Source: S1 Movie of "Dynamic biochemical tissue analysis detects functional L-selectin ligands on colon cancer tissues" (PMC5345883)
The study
The authors perfuse protein-coated microspheres over thin sections of human colon tissue in a parallel plate flow chamber, a method they call dynamic biochemical tissue analysis (DBTA), to test for ligands that bind L-selectin under shear flow. L-selectin is an adhesion molecule on leukocytes.

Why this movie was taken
It shows the basic assay with L-selectin-coated microspheres (10 µm diameter) on four tissues; antibody (hIgG)-coated control microspheres are in a separate movie. The sections are 5 µm thick, from formalin-fixed, paraffin-embedded blocks. Panels: A (top left), signet ring cell carcinoma; B (top right), mucinous adenocarcinoma; C (bottom left), papillary adenocarcinoma; D (bottom right), noncancerous colon. Grey is the transmitted-light image (the paper mentions phase contrast), 10x objective. Red X marks joined by lines are software tracks added afterwards, marking a microsphere's position about every 0.33 s; they are not a stain. The printed clock runs from 00:00 to 00:50, apparently min:s. No scale bar; the shear stress and flow direction of this movie are not stated.

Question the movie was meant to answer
How do L-selectin-coated microspheres behave under flow on each of the four colon tissues, and does this differ between tissues?

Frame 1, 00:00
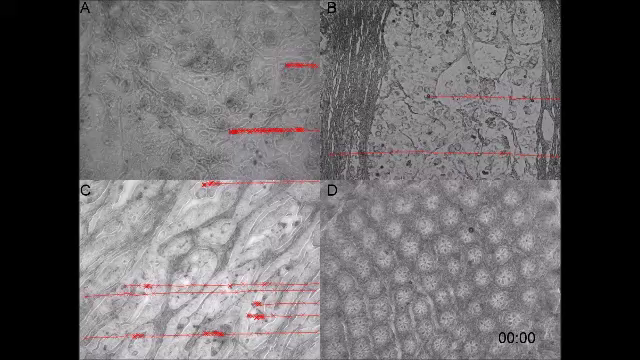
The system is a cell-free model of leukocyte capture: L-selectin on 10 µm microspheres meets glycans preserved in fixed, dead human colon sections, so only the spheres and their bonds can change. On living leukocytes, L-selectin binds sialylated, fucosylated and often sulfated glycans on mucin-like glycoproteins through bonds that form and break quickly. Under shear, new bonds forming ahead of breaking ones produce rolling well below the speed of free flow. The assay asks which tissues expose ligands able to do this.

The tissues offer different surfaces. Noncancerous mucosa (D) keeps regular, round crypts cut across, set in lamina propria; the mucinous tumour (B) has pale areas, probably mucin pools, holding scattered cells between dense fibrous bands. The signet ring tumour (A) lacks such crypt order, and the papillary tumour (C) forms elongated epithelial folds separated by stroma.

The tracks are already drawn, so they cannot be read as motion seen at time zero. Their spacing suggests sustained slow travel in A, brief slow stretches between fast runs in C, and faster travel in B. D has no track, only a dark round body that may be a microsphere. Slowing fits L-selectin binding, but without the hIgG control, nonspecific sticking remains possible.

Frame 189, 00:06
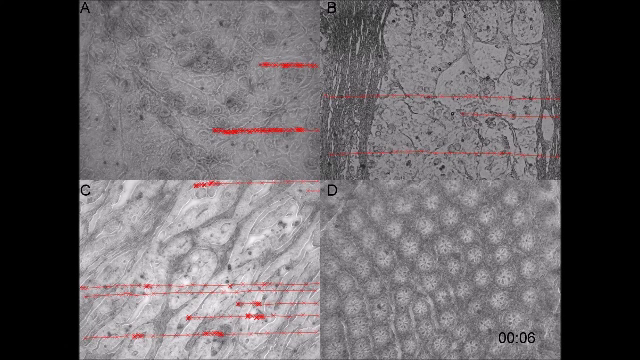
The L-selectin spheres now show three kinds of contact, all moving the same way along the flow. On the signet ring tumour (A), both tracked spheres creep forward continuously, as expected if new bonds keep replacing broken ones on closely spaced ligand. Several untracked spheres creep beside them, so rolling is common here.

On the papillary tumour (C), spheres stop and go. One stays nearly still for about 3 s, is released, runs to a new site within about a second and holds there. A neighbour makes a shorter hop and then stays put, while the uppermost creeps and then stalls. The ligand is probably patchy, with a few bonds holding each sphere until they fail under load.

On the mucinous tumour (B), one sphere leaves the field within about 2 s and another crosses steadily, each about ten times faster than those in A.

The dark body over noncancerous mucosa (D) was probably a microsphere carried above the surface: it swept past the crypts within about a second. Other small dark spheres cross D evenly in about five seconds, without a clear stop. B's tracked spheres move at about this same pace, so they are probably sliding near the tissue without lasting bonds.

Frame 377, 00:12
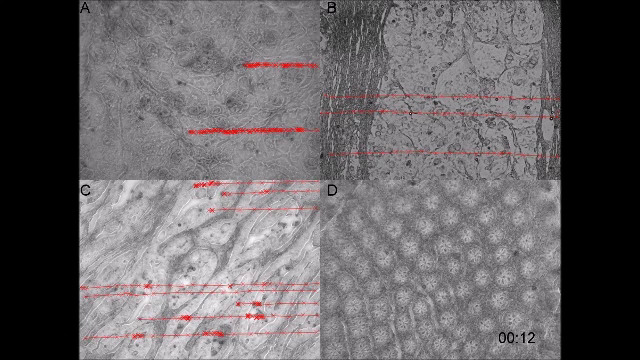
L-selectin spheres keep rolling on the signet ring tumour (A): both moved forward every second, one nearly twice as fast as the other, without stopping or letting go. Such steadiness suggests dense ligand, with bonds re-forming before the last ones break. A dark body, probably a clump, passed over the same tissue and was gone within about two seconds, so slow flow alone does not explain the creeping.

The papillary tumour (C) again catches and releases. The sphere that was holding stayed for about four seconds, edged forward, then broke away and ran on within the last second. Two newcomers arrived fast: one paused for about two seconds, ran again and stopped, while the other had just halted. Repeated stops at separate sites strengthen the case for patchy ligand.

On the mucinous tumour (B), the tracked sphere finished crossing in about four seconds without arrest, roughly ten times faster than in A. Noncancerous mucosa (D) still shows no tracked capture, only probable spheres in transit.

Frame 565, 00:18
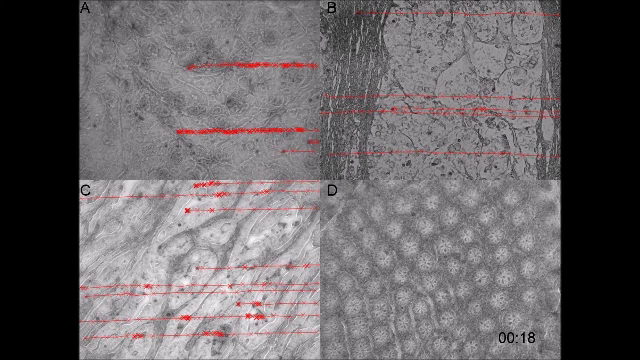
L-selectin spheres on the mucinous tumour (B) now show brief capture. One enters, lingers at one site for about two seconds, runs on and slows again at a second site; an untracked sphere also halts in the mucin-rich area after 17 s, while another crosses steadily. Ligand is therefore probably present but sparse.

On the signet ring tumour (A), rolling is less even than before. The upper sphere lurches ahead between about 16 and 18 s, then is caught again, as expected if several bonds fail together before new ones form. The lower sphere slows almost to a halt. Two newcomers enter, one already creeping.

On the papillary tumour (C), one sphere holds for about three seconds, then breaks loose and runs toward the downstream edge; another hops once and stays arrested for about five. A third travels at less than half the released sphere's speed, perhaps slowed by fleeting bonds.

Noncancerous mucosa (D) still captures nothing visible. A dark body, perhaps a clump, sweeps past quickly, but smaller spheres also cross in about four to five seconds at an even pace. These are probably close enough to touch the tissue, so their passage without pausing suggests little available ligand.

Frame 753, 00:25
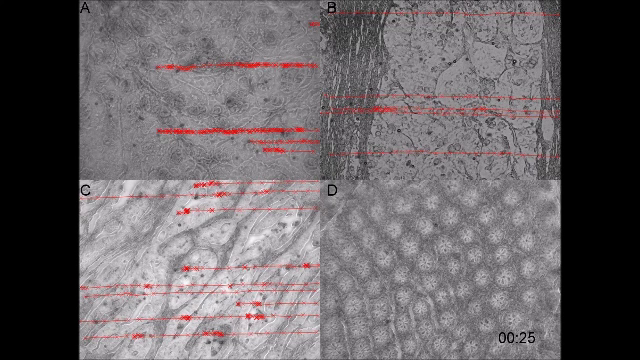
The mucinous tumour (B) can hold L-selectin spheres for several seconds. The sphere that had slowed at its second site creeps toward the fibrous band until about 23 s, about as slowly as the slower spheres in A. It then breaks free, crosses the band within about a second and leaves the field. An untracked sphere begins a similar creep through the mucin-rich area at about 20 s and is still creeping at 25 s. Ligand is probably concentrated locally here, since other spheres crossed quickly.

The signet ring tumour (A) now supports four tracked rolling spheres, and a fifth is just entering. The lower sphere, nearly halted before, creeps again. The newcomers roll steadily, one about two to three times faster than the other, perhaps reflecting different bond numbers.

On the papillary tumour (C), the long-held sphere slips free after about ten seconds, but is caught again just ahead. The slower traveller stops by 20 s and stays put, supporting the idea that fleeting bonds were braking it. A newcomer halts around 24 s where that sphere's marks had bunched, suggesting a shared ligand patch.

Noncancerous mucosa (D) still shows no capture: spheres near the surface pass at an even pace.

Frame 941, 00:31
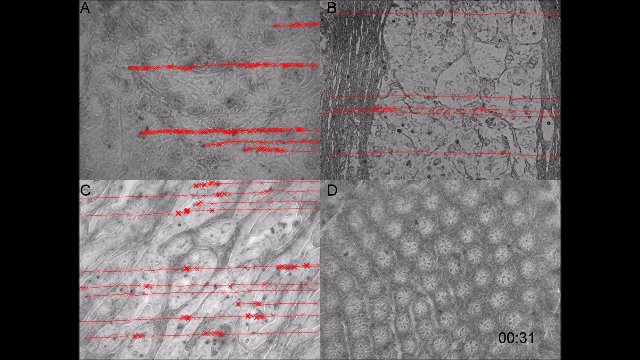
The L-selectin spheres on the signet ring tumour (A) keep rolling, and none of the five tracked spheres lets go. The faster of the earlier newcomers falls to about half its speed after 28 s, while the topmost speeds up near the end, as expected if bond number fluctuates while at least one bond always holds.

On the papillary tumour (C), the capture is reversible even after long holds. The sphere that had stopped by 20 s breaks free around 25 s, and the recaptured one follows between 27 and 28 s; both run several times faster than spheres roll in A. The sphere that halted around 24 s soon hops forward and then creeps for about five seconds, so this tissue can also support slow rolling. Another enters and stalls by about 29 s near where neighbouring spheres had bunched, suggesting a local ligand-rich zone, although surface relief could also slow them.

On the mucinous tumour (B), the untracked sphere creeps on through the mucin-rich area until about 29 s, then speeds up as it reaches the fibrous band and leaves. Another untracked sphere halts there for about two seconds from 29 s. Capture in B is therefore uncommon rather than absent, and perhaps weaker on the fibrous band. Noncancerous mucosa (D) still shows spheres in transit, without capture.

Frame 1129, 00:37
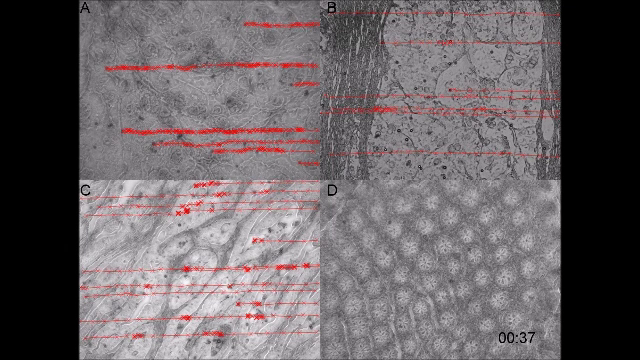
The L-selectin spheres on the signet ring tumour (A) still roll without release, and two more tracked spheres join, making seven. The fastest covers about three times the distance of the slowest over these six seconds, yet all advance, so continuous bond turnover is a property of much of this surface rather than of one favourable lane.

On the papillary tumour (C), bonds again hold, then fail. The sphere that stalled by 29 s edges to a second site, holds until about 34 s, then runs out of the field. The slow roller breaks away around 32 to 33 s, holds at a new site until about 36 s, then runs on and halts again by about 37 s. This last stop is at the site where an earlier sphere had held from 20 to 25 s, so the tissue there probably carries a fixed ligand patch. A newcomer halts near 34 s, slips slightly ahead and holds again, while a large dark clump sweeps past uncaptured.

On the mucinous tumour (B), a sphere brakes, lingers for a second or two and runs on; another slows after entering. These separate sites suggest ligand is sparse but not confined to the area near the fibrous band. Noncancerous mucosa (D) still shows no tracked capture.

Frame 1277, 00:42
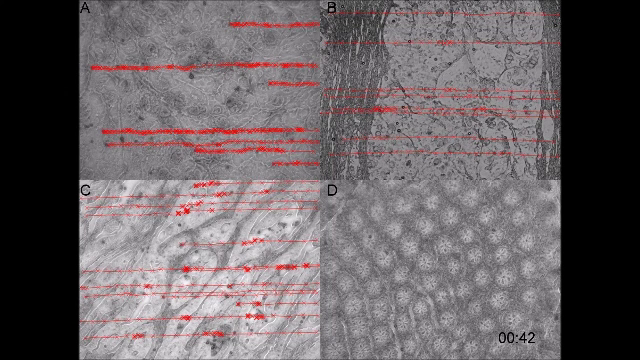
On the signet ring tumour (A), L-selectin spheres keep rolling: all seven tracked spheres advance without release, the fastest about three times as far as the slowest. Several untracked spheres or small clumps also creep beside them. The tracks therefore undercount the rolling, strengthening the view that ligand is widespread here. Another dark body arrives and moves faster, so not every particle is held equally.

On the papillary tumour (C), the sphere caught near 34 s slips forward in small steps, breaks free at about 41 s, runs ahead and slows again by 42 s. This suggests a few bonds failing under load, then possible recapture downstream. The sphere that stopped by 37 s on the previously used site stays held throughout. A newcomer runs far into the field without an obvious stop, as patchy ligand would allow.

On the mucinous tumour (B), the sphere that had slowed lingers for a second or two, then crosses to the fibrous band; another crosses steadily. An untracked sphere creeps briefly in the mucin-rich area and stops dead at about 40 s, so bonds here can also arrest a sphere firmly. Noncancerous mucosa (D) still shows no capture, although spheres continue to cross it slowly and evenly near the surface.

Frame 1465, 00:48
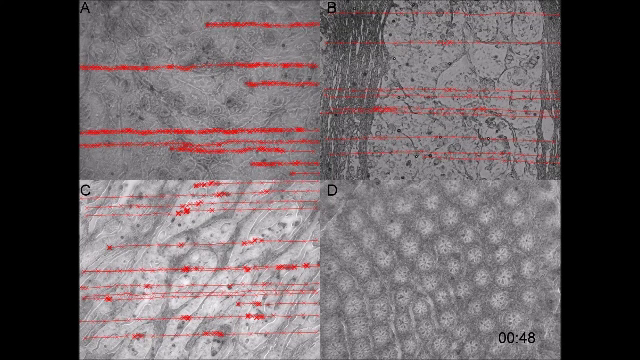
The L-selectin spheres on the signet ring tumour (A) complete their rolling without release: three reach the downstream edge of the field, two having crossed nearly its whole width, and a newcomer enters already slow. Most tracked spheres now creep at nearly equal speeds, so the earlier threefold spread probably reflected fluctuating bond number rather than fixed differences between spheres. An untracked dark body advances continuously about four times faster, whereas another sweeps away within a second, so this tissue slows particles unequally.

On the papillary tumour (C), recapture is confirmed: the sphere that slowed by 42 s pauses about a second, breaks free after 43 s, runs to a new site by 45 s and holds there. The sphere on the shared site is released near 43.5 s after about six seconds and runs to the downstream edge. The newcomer that ran unhindered is arrested far downstream by about 44 s, holds for about four seconds and breaks away after 48 s. Bonds therefore keep failing even after firm stops.

On the mucinous tumour (B), a new sphere travels about ten times faster than those in A, while the untracked sphere stopped at 40 s stays arrested. Noncancerous mucosa (D) still shows no capture.

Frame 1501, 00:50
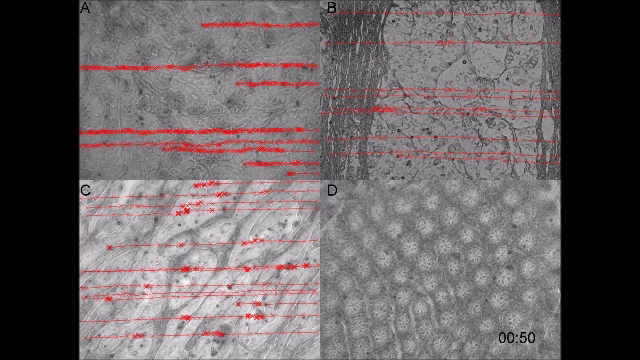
The L-selectin spheres still within view on the signet ring tumour (A) keep rolling to the end: all five tracked spheres advance, the fastest at least two and a half times as far as the slowest. The spread seen earlier has returned after near-equal speeds, as expected if the number of bonds keeps fluctuating, though this interval is short.

On the papillary tumour (C), the sphere that broke away after 48 s reaches the downstream edge by 49 s, while the one that stopped by 45 s shows no further movement, consistent with continued holding. On the mucinous tumour (B), the latest tracked sphere slows to well below the tenfold speed seen before, perhaps braked by brief bonds, and the untracked sphere stopped at 40 s is still arrested. Noncancerous mucosa (D) ends without capture, although spheres have crossed it near the surface throughout.

The tissues thus differ: continuous rolling in A, catch and release in C, mostly free passage with occasional capture in B and none evident in D. Ligand density or spacing probably explains this. These are single fields, but in the separate hIgG movie slow spheres are absent from the signet ring tumour and fewer on the papillary one, which supports L-selectin-dependent binding.

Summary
L-selectin on microspheres tests fixed human colon sections for ligands able to hold it under flow; the tissue is dead, so only bonds change. On the signet ring tumour (A), spheres crept from start to finish: two early ones were nearly across by 42 s, seven tracked spheres were rolling together by then without release, and several untracked ones crept beside them. New bonds presumably formed before old ones all broke, though lurches (16–18 s) and changing speeds suggest bond number fluctuated.

On the papillary tumour (C), spheres ran, stopped for seconds, broke free and were often caught again (one near 34 s, freed after 43 s, held by 45 s), as expected if ligand is patchy. On the mucinous tumour (B), most crossed in about five seconds, roughly ten times faster than in A, with brief pauses, one slow creep from 18 to 23 s that ended in release, and untracked captures, including an arrest from 40 s to the end. Over noncancerous mucosa (D), some spheres swept past within about a second and many crossed near the surface in about four to five seconds, but none was captured.

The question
The movie largely answers the question. Sphere behaviour clearly differs between tissues: continuous rolling in A, catch and release in C, mostly free passage with occasional capture in B and no evident capture in D. D is a real negative rather than an empty field, because its slower spheres move at about the pace of B's uncaptured ones. The 12, 31, 42 and 50 s frames show the contrast best: closely spaced marks lengthen steadily in A, clusters separated by long gaps appear in C, mostly widely spaced marks cross B, and D stays trackless.

This movie alone cannot show that L-selectin causes the difference, but its companions support it. With hIgG spheres, no slow rolling appears in A, little in B and less in C than with L-selectin; after EDTA, adhesion stops; and the authors report that sialidase abolishes attachment. Each tissue is still one field, shear stress is not stated, and the tracks miss many contacts.

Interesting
1. In C, different spheres stopped at the same sites: two tracked spheres held at one spot (20–25 and 37–43 s), and at least four untracked ones lingered in turn just beside it. The hIgG movie shows the same field, and near-surface spheres passed those untracked stopping sites without lingering, so ligand patches explain the stops better than surface relief; confidence is fairly high. Staining this field for sialyl Lewis x-type glycans and mucins could test it.

2. In B, one tracked and one untracked sphere crept through the mucin-rich area and sped up on reaching the fibrous band (about 23 and 29 s). Ligand may lie on the mucin side rather than in stroma, but two spheres are weak evidence, and one hIgG sphere also crept at this boundary. Mapping many stops against epithelium, mucin and stroma would help.

3. Rolling spheres in A changed speed repeatedly, and the roughly threefold spread narrowed before widening again by 50 s. This probably reflects changing bond number rather than fixed sphere differences; confidence is moderate. Varying L-selectin density and shear with faster imaging could separate bond turnover from uneven ligand.

